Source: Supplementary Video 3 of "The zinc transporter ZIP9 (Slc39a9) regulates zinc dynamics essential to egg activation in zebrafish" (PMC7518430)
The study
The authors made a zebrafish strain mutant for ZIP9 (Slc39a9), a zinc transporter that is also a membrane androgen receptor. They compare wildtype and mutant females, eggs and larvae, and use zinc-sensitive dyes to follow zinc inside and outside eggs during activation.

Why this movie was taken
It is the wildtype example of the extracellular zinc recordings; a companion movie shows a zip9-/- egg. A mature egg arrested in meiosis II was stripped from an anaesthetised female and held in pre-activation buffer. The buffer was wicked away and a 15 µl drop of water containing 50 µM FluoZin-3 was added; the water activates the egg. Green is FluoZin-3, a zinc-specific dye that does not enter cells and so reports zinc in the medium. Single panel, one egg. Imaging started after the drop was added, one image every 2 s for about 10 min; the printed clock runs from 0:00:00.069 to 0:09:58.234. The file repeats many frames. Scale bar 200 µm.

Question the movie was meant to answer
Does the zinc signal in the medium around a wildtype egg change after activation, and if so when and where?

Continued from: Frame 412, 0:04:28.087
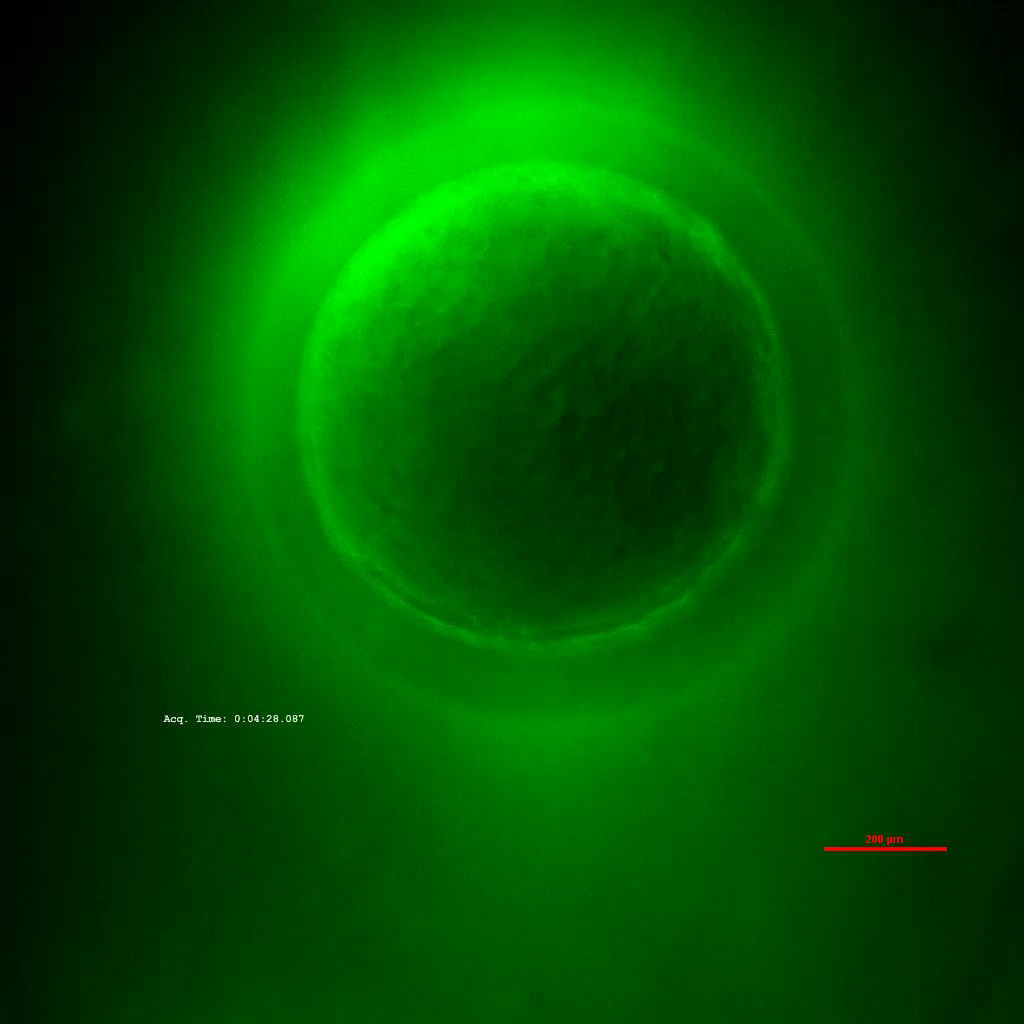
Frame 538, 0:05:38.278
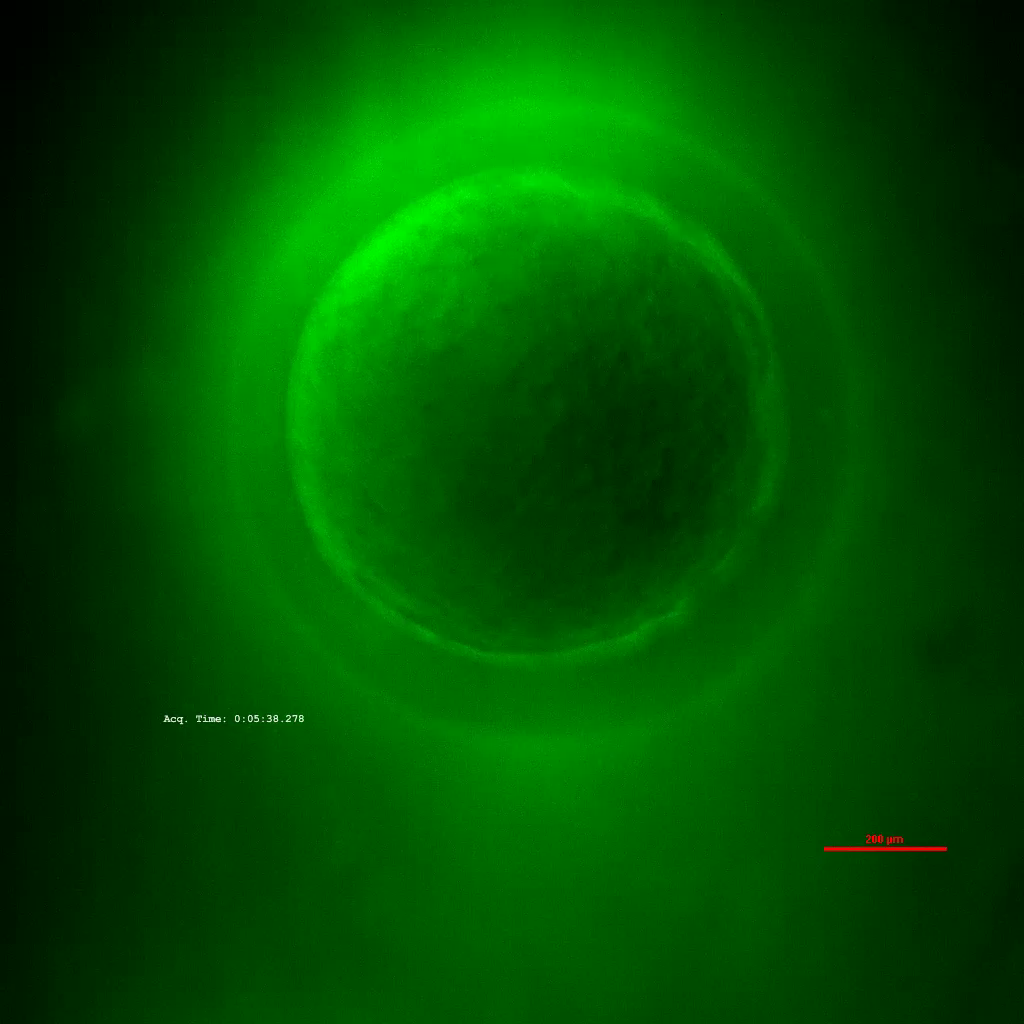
The egg now seems to be settling after its main zinc release, with slow clearance continuing and no new source appearing. FluoZin-3 fades only gradually in the band along the old release region and in the halo outside the chorion, much more slowly than when the saturated cap broke up. A leftover fraction bound to secreted material, leaking slowly, would explain this; weak continued release would too. The distant medium keeps brightening a little, as expected if zinc is spreading away from the egg.

The chorion is still lifting, with its far edge about 20–25 µm further out and its diameter up by about 22 µm, a slower pace than before. The egg and chorion again move together by roughly 15 µm in that direction, while the space beneath the coat widens by several micrometres on both the cap side and the far side. Water drawn in by secreted material probably drives the lifting, though some of the shift is movement of the whole egg.

About a third of the way through, a small step appears in the rim on one flank and persists, while the doubled rim nearby becomes wavier. The cortex may be folding or reshaping as cytoplasm starts to reorganise, but slight egg rotation is also possible. The blastodisc cannot be identified yet.

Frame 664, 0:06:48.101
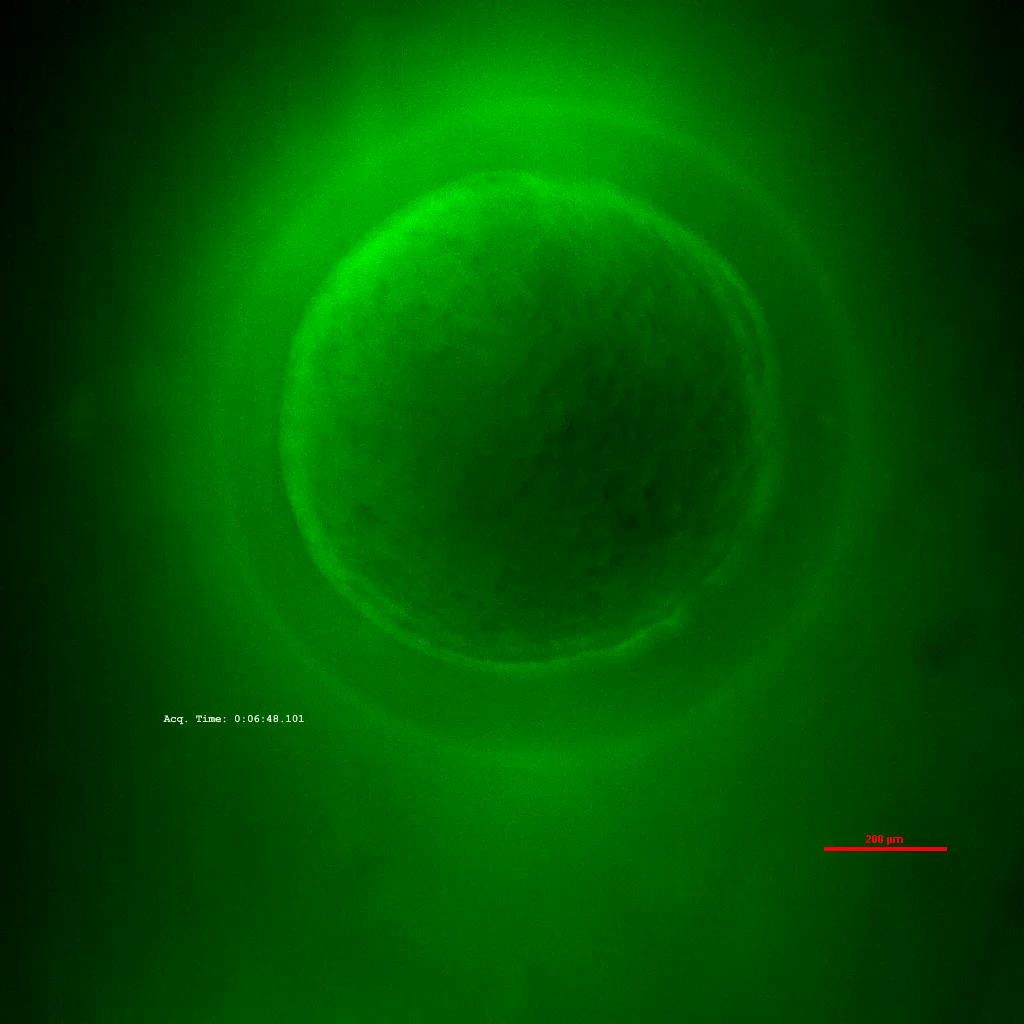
The egg is still clearing zinc slowly while its cortex changes shape, and I see no renewed release. FluoZin-3 fades only slightly in the band over the old source region and in the halo beyond the chorion. This fits gradual leakage from a retained fraction, although a trickle of new release could still be offsetting part of the loss.

The chorion keeps lifting at nearly the same slow pace, its far edge moving about 20 µm outward. The egg margin there advances almost 20 µm while the cap-side margin barely moves, so the outline lengthens by about 10 µm as well as shifting a little. One flank also straightens into a slight shoulder, and the roughness on the opposite upper margin smooths out. Cortical contraction with early cytoplasmic movement probably underlies this, but rolling or a focus change could mimic it.

The step in the rim persists and the doubled contour becomes clearer nearby, favouring a real surface feature over a passing blur. No blastodisc is identifiable.

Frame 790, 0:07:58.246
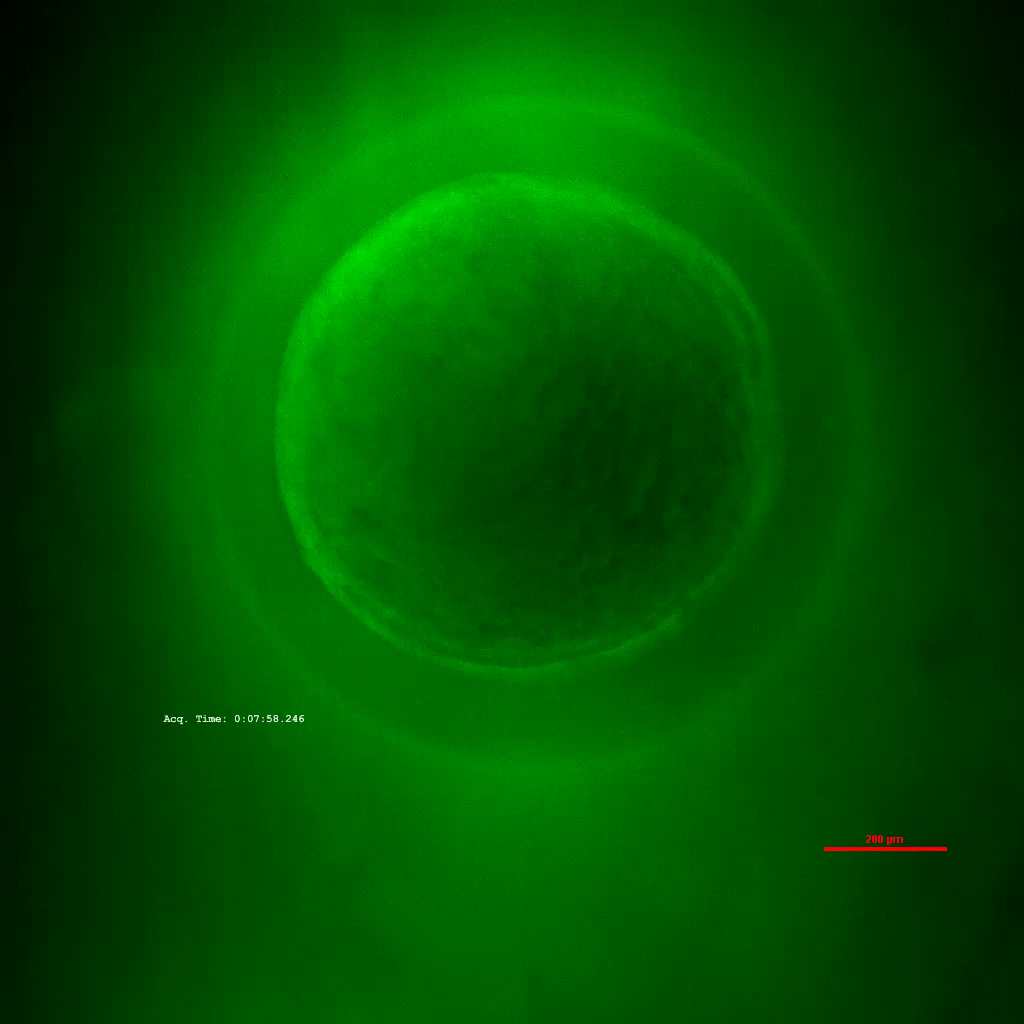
The egg is still reshaping its surface while its zinc signal runs down slowly, and I see no new release. FluoZin-3 dims a little over the old source band and in the halo. As that glare thins, the chorion's edge on the cap side stands out as a separate line, so retained zinc is probably still leaking outward.

The chorion keeps lifting at almost the same rate: its far edge moves a little under 20 µm and its diameter grows by about 20 µm in 70 s, only slightly less than in the previous interval. The space beneath it is therefore still filling, with no sign yet of a sharp limit.

The egg itself becomes more angular. Its flanks bulge slightly while the cap-side margins between them flatten, and these small changes build gradually rather than in one jerk. Uneven cortical contraction, with cytoplasm starting to move, would explain this, but slow rolling could too. The doubled rim becomes less distinct on the far flank and the step softens, so part of that relief may be temporary or tilting out of focus. There is still no recognisable blastodisc.

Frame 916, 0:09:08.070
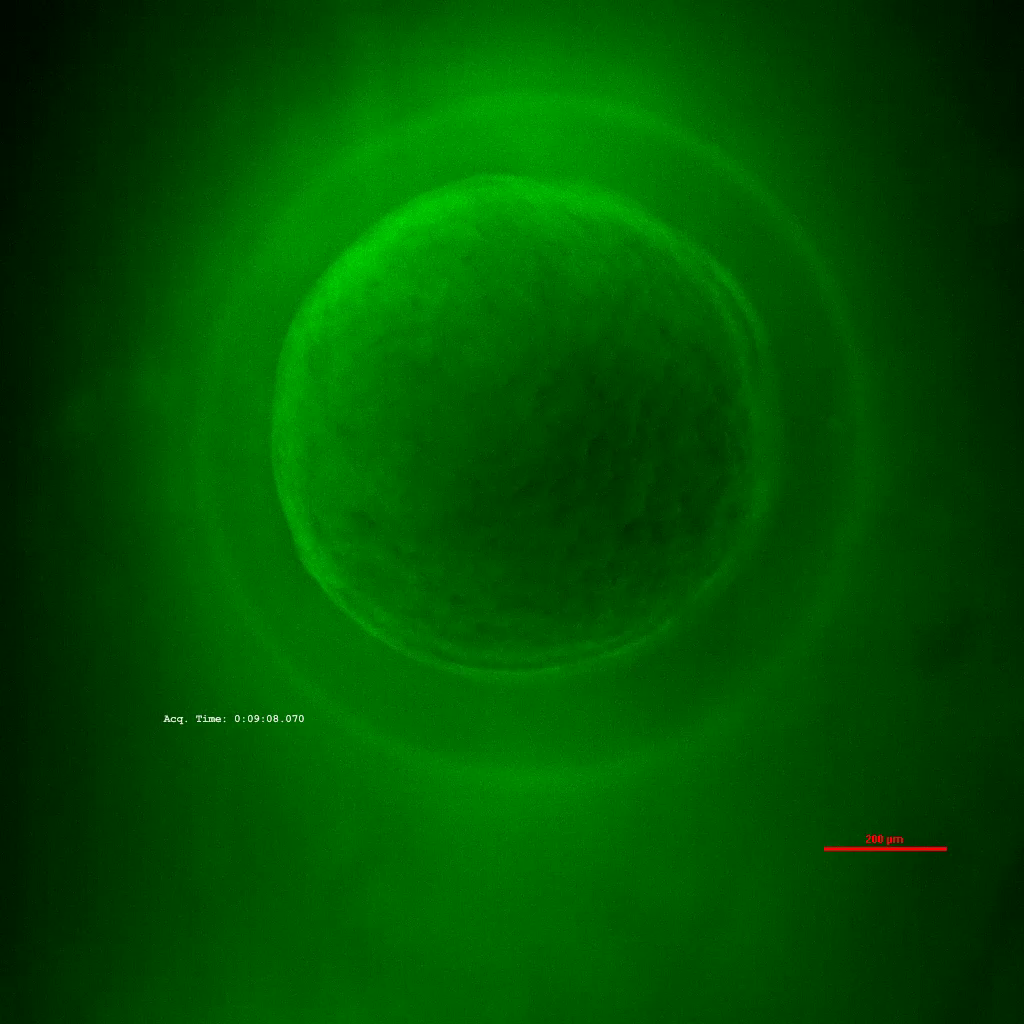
The egg is still running down its zinc signal without renewed release, while its chorion continues to lift slowly. FluoZin-3 dims slightly and steadily over the old source band and the halo. The asymmetry survives nine minutes after recording began, which favours a retained zinc fraction that leaks slowly, though weak residual release remains possible.

The chorion's far edge moves about 15 µm further out and its diameter grows by almost 20 µm, close to the pace of the previous interval. Swelling beneath the coat therefore goes on, with at most a gentle slowing. In other zebrafish eggs chorion expansion raises the enclosed volume by about 400% (PMC7055395), so further widening would not be surprising.

The egg's outline barely changes overall. The step on one flank and the notch on the far margin smooth out, while the doubled rim persists on the other flank. Cortical relaxation could do this, but so could slight rolling. Faint dimples are still visible over the face, without clear strengthening in the old source region. No blastodisc is identifiable, which is unsurprising because in zebrafish it takes tens of minutes to build.

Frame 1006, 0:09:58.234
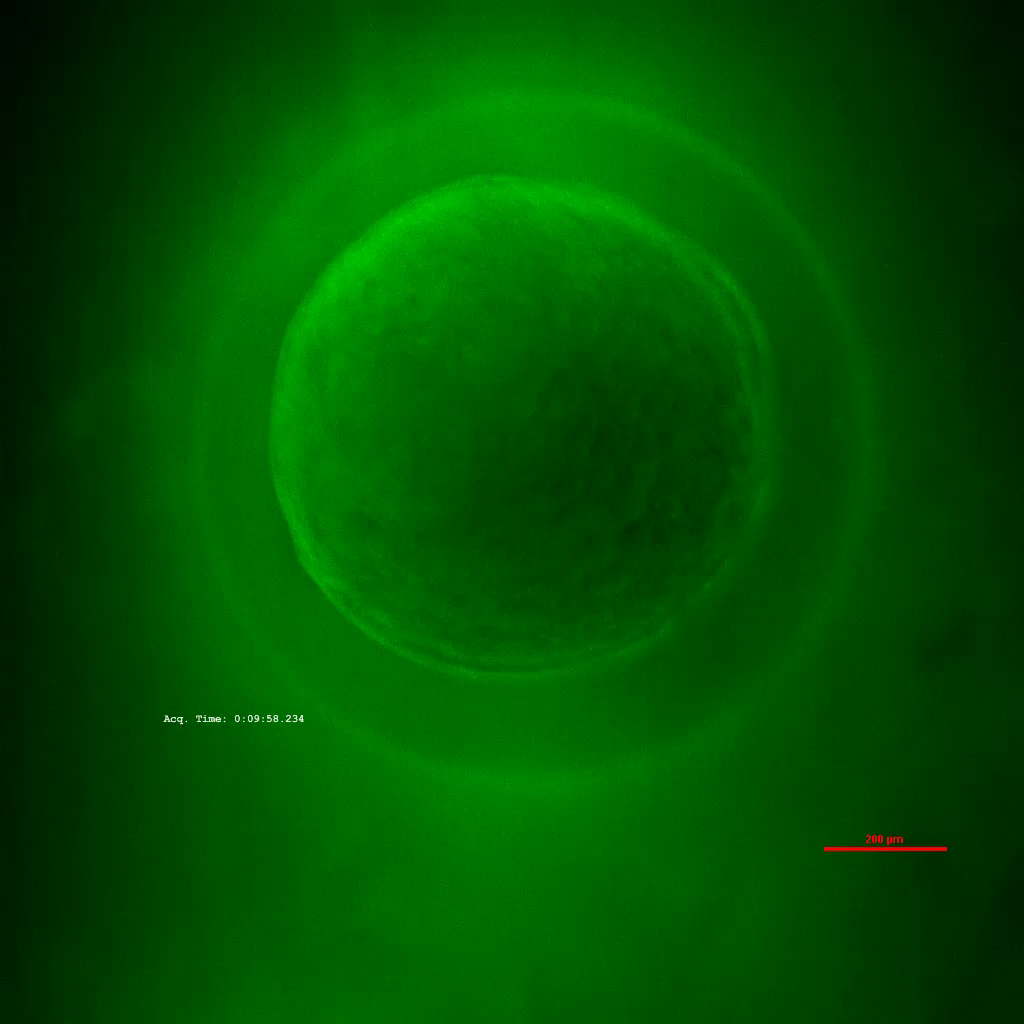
The egg ends the recording with its zinc signal still running down and no second release. FluoZin-3 fades only slightly over the old source band and halo, and the band stays almost twice as bright as the opposite side, so the retained zinc has not evened out around the egg. The chorion still widens by about 10 µm in these 50 s, slightly slower than before but without stopping, so the recording ends before swelling is shown to be complete.

The egg's outline changes by only a few micrometres, but the fine relief on its dark face rearranges while the doubled rim on one flank persists. Slow cortical movement or slight rolling could explain that.

Overall, this wildtype egg shows an early, local rise in extracellular zinc that builds for about a minute and a half, with a much weaker rise around the rest of the egg, followed by loss through the chorion while the distant medium brightens. Cortical granule release is the likely source, but fusion was not imaged directly, and no wave crossing the egg was resolved. Saturation hides the true peak.

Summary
A mature fish egg is built to remake its surface when it meets water: cortical granules fuse with the membrane, and their secreted contents draw in water and lift the chorion. In this wildtype egg, FluoZin-3 reports zinc accumulating outside the membrane as that response proceeds. A small patch is already present at 0:00; by 0:14 separate foci have joined into an arc, and by 0:48 one continuous, partly saturated cap covers about a third of the margin. The saturated cap is largest at about 1:30–1:40, then shrinks, fastest between about 2:45 and 4:00, as clearance overtakes supply. A dim band over the old source and a halo beyond the chorion persist to 9:58, so zinc probably leaks out while some stays bound near the surface. The chorion hardly moves until about 1:30, then widens from roughly 0.9 to 1.1 mm, fastest before 3:18 and still slowly at the end, while the cortex slowly reshapes. The main zinc release therefore comes before most of the lifting seen here. Granule fusion is the probable source but was not seen directly; in the companion recording of zinc inside a wildtype egg, most bright zinc vesicles fade over 10 min, though blurring adds to that loss.

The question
Yes, the zinc signal around this wildtype egg changes, and the movie answers partly. The main rise is local and early: compare the small patch at 0:00:00 with the saturated cap at 0:00:48, mostly between the egg and chorion on one side. The opposite side also brightens, by about 70–80% between the start and 1:28, and then dims. A comparable all-round increase occurs in the companion zip9-/- egg, which forms no saturated cap, so that diffuse part may be weak release or simply dye entering under the coat. By 0:03:18 the cap is shrinking and the halo outside the chorion is broad; by 0:06:48 and 0:09:58 a weaker asymmetry remains, while the distant medium is brighter than at the start. Timing and place are therefore clear after imaging began. True onset, peak and total amount are not, because there is no baseline and the cap saturates. Dye mixing and residual zinc also lack an unactivated control, although in the companion calcium recording another wildtype egg's zinc signal starts from a dark field and is one-sided too.

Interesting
Zinc accumulates on one side, without a resolved wave. The companion calcium recording suggests why: there calcium near the surface is highest on one side at about 10 s, and zinc appears on that same side at about 40 s. In mouse eggs the zinc spark is also brightest over one hemisphere, opposite the sperm entry site (PMC4796984), and zebrafish eggs are reported to lack cortical granules at the animal pole (PMC8446563). Uneven granules, a local calcium rise or uneven water contact could each produce the asymmetry. I am confident of the asymmetry, not its cause. Marking the micropyle and imaging calcium and granules together, with the drop applied from different sides, would test this.

By 9:58 the space beneath the chorion opposite the cap is dimmer than the medium just outside. Secreted material may bind zinc away from the dye, or the chorion may hinder dye entry; optical thickness could also contribute. I am moderately sure of the contrast. Adding saturating zinc and a zinc-insensitive tracer would separate these.

The egg's profile widens gradually from about 0.72 to 0.80 mm, with more of the increase after 3:18 than before it. Added granule membrane could permit flattening or swelling, but the blurred first outline, a less circular late shape and focus shifts make this uncertain. Side-view or three-dimensional imaging with a membrane dye would measure shape and volume.

